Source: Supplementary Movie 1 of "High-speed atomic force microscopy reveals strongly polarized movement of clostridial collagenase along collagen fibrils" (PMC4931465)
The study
The authors use HS-AFM in liquid to film collagen fibrils on a mica surface and single collagenase molecules acting on them, mainly the bacterial enzyme ColG from Clostridium histolyticum.

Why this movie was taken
It shows the collagen substrate before any enzyme is used. There are no cells and no collagenase. Purified rat tail type I collagen (9 µg/mL, not pepsin-treated) is on freshly cleaved mica in 50 mM Tris-HCl, 200 mM KCl, pH 7.5, at room temperature; its orientation was not controlled by flow. The paper calls the flat collagen assemblies microribbons. There is no fluorescent label: the gold colour scale reports surface height (Z-scale 5 nm), with brighter meaning higher and dark meaning low. Single panel, 1000 × 1000 nm scan, 10 s per frame; the printed clock (h:min:s) runs from 00:57:10 to 01:24:00; its zero point is not stated. Scale bar 200 nm.

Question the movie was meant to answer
How is the collagen arranged on the mica, and does its arrangement or coverage change over time?

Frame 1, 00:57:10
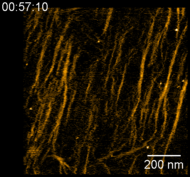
Type I collagen is assembling here on bare mica, with no cells or enzyme to guide it. Each molecule is a triple helix about 300 nm long and 1.5 nm thick. The rat tail protein was not pepsin-treated, so it should keep its telopeptides, the short non-helical ends that help neighbouring molecules bind in staggered register. In other AFM work, potassium-containing buffer and the mica lattice steer adsorbed collagen into parallel, flat assemblies, balancing attachment to the crystal against attachment between molecules. The movie asks whether this substrate arranges itself and keeps changing before any collagenase is added.

At this point the collagen is already ordered but covers the mica only partly. Most strands share one steep axis, and since no flow oriented them, the mica lattice is the likely guide. Several strands run well over 300 nm, so they must contain molecules joined or overlapped along their length. The thicker, higher ones split and merge, as expected of laterally associating bundles. A few strands near the lower edge bend across the main axis, so alignment is incomplete. Low, grainy material between strands may be loosely bound or mobile collagen, though scan noise could contribute. The few tall dots are unidentified particles, perhaps aggregates. No clear 67 nm banding is resolved.

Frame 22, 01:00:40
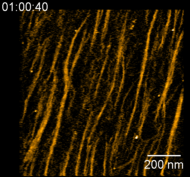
The collagen is still assembling: over three and a half minutes it covers more of the mica, with the fraction of the central and right field standing above a fixed height rising from roughly 10% to 24%. The strands bent across the main axis at the lower edge are largely gone within the first 40 s, and a curved strand that arcs across the upper centre at 00:57:20 is lost by 00:57:50. They may have detached or swung into line, but the turn itself is not seen. A few thin curved strands remain, so some collagen is still weakly held.

A microribbon on the left extends its upper end by nearly 200 nm, mostly between about 00:58:20 and 00:59:30, while a neighbour comes to meet it in a Y. That is less than one molecule's length, so a few molecules docking, or a loose end settling, could explain it. From 00:59:40 to 01:00:20 smeared material surrounds this ribbon and spreads into the sparse centre, then clears, probably loose collagen under the tip that mostly failed to bind. Growth is reversible elsewhere too: a central strand spans the sparse area, then loses its connection to the strand above. Mobile collagen probably samples the surface and stays where mica and neighbours both hold it.

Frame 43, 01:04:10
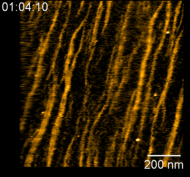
Collagen keeps joining existing microribbons, sometimes as a large piece. At 01:01:10 a tall, smeared mass about 200 nm wide sits over the central ribbons for a single scan. It is probably a loose aggregate from solution, moving under the tip, though brief loss of surface tracking could contribute. By 01:01:20 it has sunk to a lower, broader patch, and the blurred collagen left behind resolves by 01:03:00 into parallel strands before blurring again. Some of it may have spread and aligned on the surface. The thin strand just to its left comes and goes: it is clear again at about 01:03:20 and faint by 01:04:00, so its hold on the mica is weak.

Elsewhere assembly is steadier. A thin curved strand meets the straight ribbon to the right in a Y by 01:01:10, and that ribbon then widens, from roughly 27 to 43 nm as imaged, mostly after 01:03:00, consistent with lateral zippering. The loop beside it flickers on and off until about 01:02:40; by 01:03:10 a straight extension of the neighbouring ribbon occupies that side. The leftmost ribbon thickens and lengthens upward by roughly 200 nm, mostly after 01:03:00. Tip broadening could exaggerate widths, but the new connections support real growth along the common axis.

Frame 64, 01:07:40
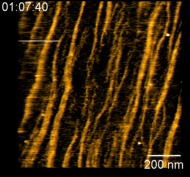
Collagen is now thickening in its established microribbons while the sparse centre exchanges strands without a net gain. The leftmost ribbon widens from roughly 34 to 49 nm as imaged, whereas coverage in the centre slips from about 30% to 25%. Regular bands now cross the two large left ribbons about every 55 nm by the printed scale and keep their places from frame to frame. They are probably the D-bands of molecules packed in staggered register, usually quoted at 67 nm; scanner calibration could explain the shortfall.

In the centre, the broad, blurred material left after the large mass resolves into narrow parallel strands. Beside them, a short strand with a free upper end is clear at 01:05:50, fades, and by 01:07:40 a longer, thinner strand lies nearby, so collagen there is probably binding and releasing repeatedly. Strands with few neighbours have fewer lateral contacts to hold them.

On the left, the forked ribbon loses most of its thin side branch and keeps one straight arm, whereas the strand to its left loses its upper part by about 01:05:20. Detachment and merging are both possible for the branch. To the right, two adjacent ribbons widen and nearly touch after 01:06:30, consistent with lateral recruitment. Below them, a thin loose strand curves back to meet its ribbon, forming a loop, so not all new contacts follow the common axis.

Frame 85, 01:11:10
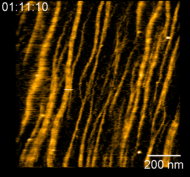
Collagen is now filling the sparse centre, and strands that had been broken or transient join into long, continuous ones. A grainy, interrupted strand becomes continuous by 01:08:10. Its neighbour, which had a free lower end, advances after 01:09:30 and by 01:10:30 connects with a strand coming up from below. The first strand then bows sideways and meets the same junction. The gap closed is roughly one molecule long, so a few molecules docking in overlap could bridge it, though capture of already adsorbed loose collagen is equally possible. Right of centre, the thin isolated strand runs on into the strand below by 01:07:50 and stays continuous. Once bridged, a strand is held along more of its length and should escape less easily.

Above it a new short ribbon enters from the upper edge of the field, where bare or grainy mica lay before; it is plain by 01:08:40 and thickens, but ends abruptly beside a tall particle. Established ribbons also gain thin side strands: two on the left form Y-junctions by about 01:09:30 and persist, which favours lateral zippering. On the right, a narrow strand lengthens downward by about 200 nm, while the loop remains. Fewer grains lie between strands, probably because mobile collagen has been incorporated, although steadier scanning could contribute.

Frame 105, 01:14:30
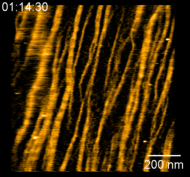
Collagen is both spreading and consolidating: separate central strands become continuous and merge, and coverage of the central and right field rises from about 37% to 44%. The bands across the large left ribbons also sharpen without moving along the axis, so added molecules probably join in register with those already there.

The short ribbon ending abruptly above the right-centre strand gains a thin link to it, clear by 01:14:00 and still present at the end. Below, two converging strands become one thicker strand between about 01:12:20 and 01:14:00, consistent with lateral zippering. Nearby blurred collagen gives way partly to a narrow, straight strand, while some granular material lower down disappears, so loose molecules may be either incorporated or released.

The junction formed earlier is not fixed. The straighter strand, which had continued into the left lower strand, seems to connect to the right one by about 01:14:20, leaving the bowed strand on the left. Such partner switching suggests weak, reversible contacts rather than covalent crosslinks.

On the left, smeared material between two broad ribbons comes and goes, nearly clearing at 01:14:00. It is probably mobile, poorly anchored collagen, though imperfect tip tracking could contribute.

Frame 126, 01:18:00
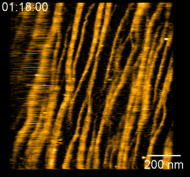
Collagen strands are still swapping partners, and the exchange is quick compared with the slow thickening. The bowed central strand keeps its lower junction through 01:17:20; in the very next scan, 10 s later, it has straightened and joins the thick ribbon to its left. Its former lower partner now meets the straight strand on the right in a Y. The bend may have stored strain that straightening relieved, with the free end then zippering onto a larger neighbour; in other HS-AFM work on collagen, thermal motion of flexible ends helps them find neighbours (PMC8477367). This strengthens the case for reversible contacts, and because the upper part of the strand stays in place, a swing is likelier than detachment and fresh docking.

To the right, a thin strand becomes continuous up to the top of the field by 01:17:30. Coverage in the centre keeps rising, from about 40% to 47% before the last blurred scans. Two broad ribbons seem to touch at 01:18:00, but that scan is streaked and a gap still showed at 01:17:20, so the contact is not established.

On the far left, tall smeared material spreads, recedes and ends as streaks, so it shows no lasting growth; loosely held collagen or poor tip tracking could explain it.

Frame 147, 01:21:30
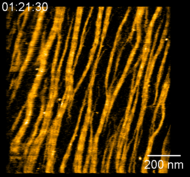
Collagen is still trading contacts within a largely persistent lattice; coverage is nearly level over these minutes, and new junctions form where loose strand ends lie beside larger neighbours. The thin strand right of centre, which had a faint, free lower end, joins the adjacent ribbon in a Y by about 01:19:50 and keeps that contact, consistent with lateral zippering. Blurred material beside it gives way to thin strands, either by alignment or by release. Above, a small loop turns into a thick arm and a frayed one by 01:21:30, so lateral contacts there are being redistributed. The bowed strand's switch to the left-hand ribbon has lasted, suggesting that some swaps settle into stable binding.

On the far left, a tall smear peaks at 01:18:20 and then mostly clears by 01:19:40 to show distinct ribbons, so tracking probably contributed to it; smaller patches at the very edge still recur. One tapered end there then advances by roughly 100 nm, mostly after 01:20:50, through docking or settling of loose collagen.

The two broad ribbons right of centre are separated by a clear gap once the scan sharpens at 01:18:40, so they remain distinct neighbours.

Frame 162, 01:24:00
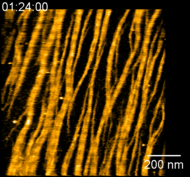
Collagen ends the movie still exchanging strands within a stable, aligned lattice, with local gains and losses. A frayed free end beside a thick left-centre ribbon grows into a thin strand roughly 100 nm longer, mostly by 01:22:20, then wavers. Docking or settling of loose collagen could explain it. On the left, a side branch becomes thin and frayed by 01:23:30, probably losing weakly held molecules.

Right of centre, the frayed strand near the small loop stops bridging two ribbons by about 01:23:30 and now lies along the left one, which looks thicker, consistent with lateral zippering. The loop is closed again, so its opening in my last note was temporary. Farther right, a hooked strand end now meets the ribbon to its left.

Thus the common axis and larger microribbons persist without enzyme, while thin strands remain labile. Coverage has not simply stopped after an early gain: in the centre and right it has climbed from about 10% at the start and 37% at 01:11:10 to 54% now, mostly because ribbons widened and sparse areas filled.

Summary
Type I collagen assembles on mica without cells or enzymes: triple helices adsorb, bind side by side and build flat microribbons. The mica lattice probably sets their common axis, since no flow did. At 00:57:10 thin, interrupted strands share that axis, with a few bent across it near the lower edge. By 01:04:10 those are gone and ribbons are longer and broader, despite a passing aggregate-like mass at 01:01:10. From 01:07:40 to 01:11:10 broken central strands join into continuous ones. Loose strands also swap neighbours: between the scans at 01:17:20 and 01:17:30 the bowed strand moves to the left-hand ribbon, where it stays. Ribbons keep widening and sparse areas keep filling through most of the movie; the leftmost large ribbon goes from about 20 to nearly 60 nm as imaged. At 01:24:00 broad, regularly banded ribbons coexist with frayed ends, Y-junctions and loops. Docking from solution and capture of adsorbed collagen could both contribute. The scanned area moved about 130 nm to the left, bringing far-left ribbons into view, so they are not all new growth.

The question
The collagen lies as roughly parallel, flat microribbons along one steep axis, linked by Y-junctions and separated by bare mica. The axis is already present at 00:57:10 and its tilt stays within about two degrees, while cross-running strands disappear early. Coverage changes much more: in the centre and right of the field, the fraction above a fixed height rises from roughly 10% at the start to 32% at 01:04:10, 37% at 01:11:10 and 54% at 01:24:00, though mica gaps remain. Individual strands also exchange contacts, notably at 01:17:30. A similar rise, from about 10% to 80% in under nine minutes, is reported for bovine type I collagen on mica (PMC8477367). The movie answers the question clearly, but exact percentages depend on the height cut-off, tip broadening and left-side blur, and one field cannot show that the mica sets the axis.

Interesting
1. Ribbons widen while the gaps lose their grainy material. The grain in the gaps grows until about 01:01 to 01:02, then falls to about a fifth of that level by 01:24:00. Existing ribbons may capture mobile collagen better than bare mica does. Moderately sure, as better tracking could also clear the gaps. Test: wash out free collagen, then measure ribbon width and height over time; continued widening would implicate adsorbed molecules.

2. Thin strands change partners within one 10 s scan, whereas broad ribbons persist. Contacts are probably weak individually and stable when numerous. Fairly sure of the exchange, less of its cause, since the tip may push strands. Test: vary tapping force and scan interval, and compare pepsin-treated collagen to probe the telopeptides.

3. Bands about 55 nm apart by the printed scale cross the large ribbons, strengthen until about 01:14:30, and keep their positions as the ribbons widen. They are probably D-bands, so new molecules seem to join in register and ribbons do not slide. Fairly sure of the bands, less of their spacing, which is shorter than the usual 67 nm. The lower-right loop, present for most of the time after 01:07, could be held open by mismatched register or mica adhesion; that is speculative. Test: calibrate the scanner, image at higher resolution, and compare the bands on the two arms of the loop.

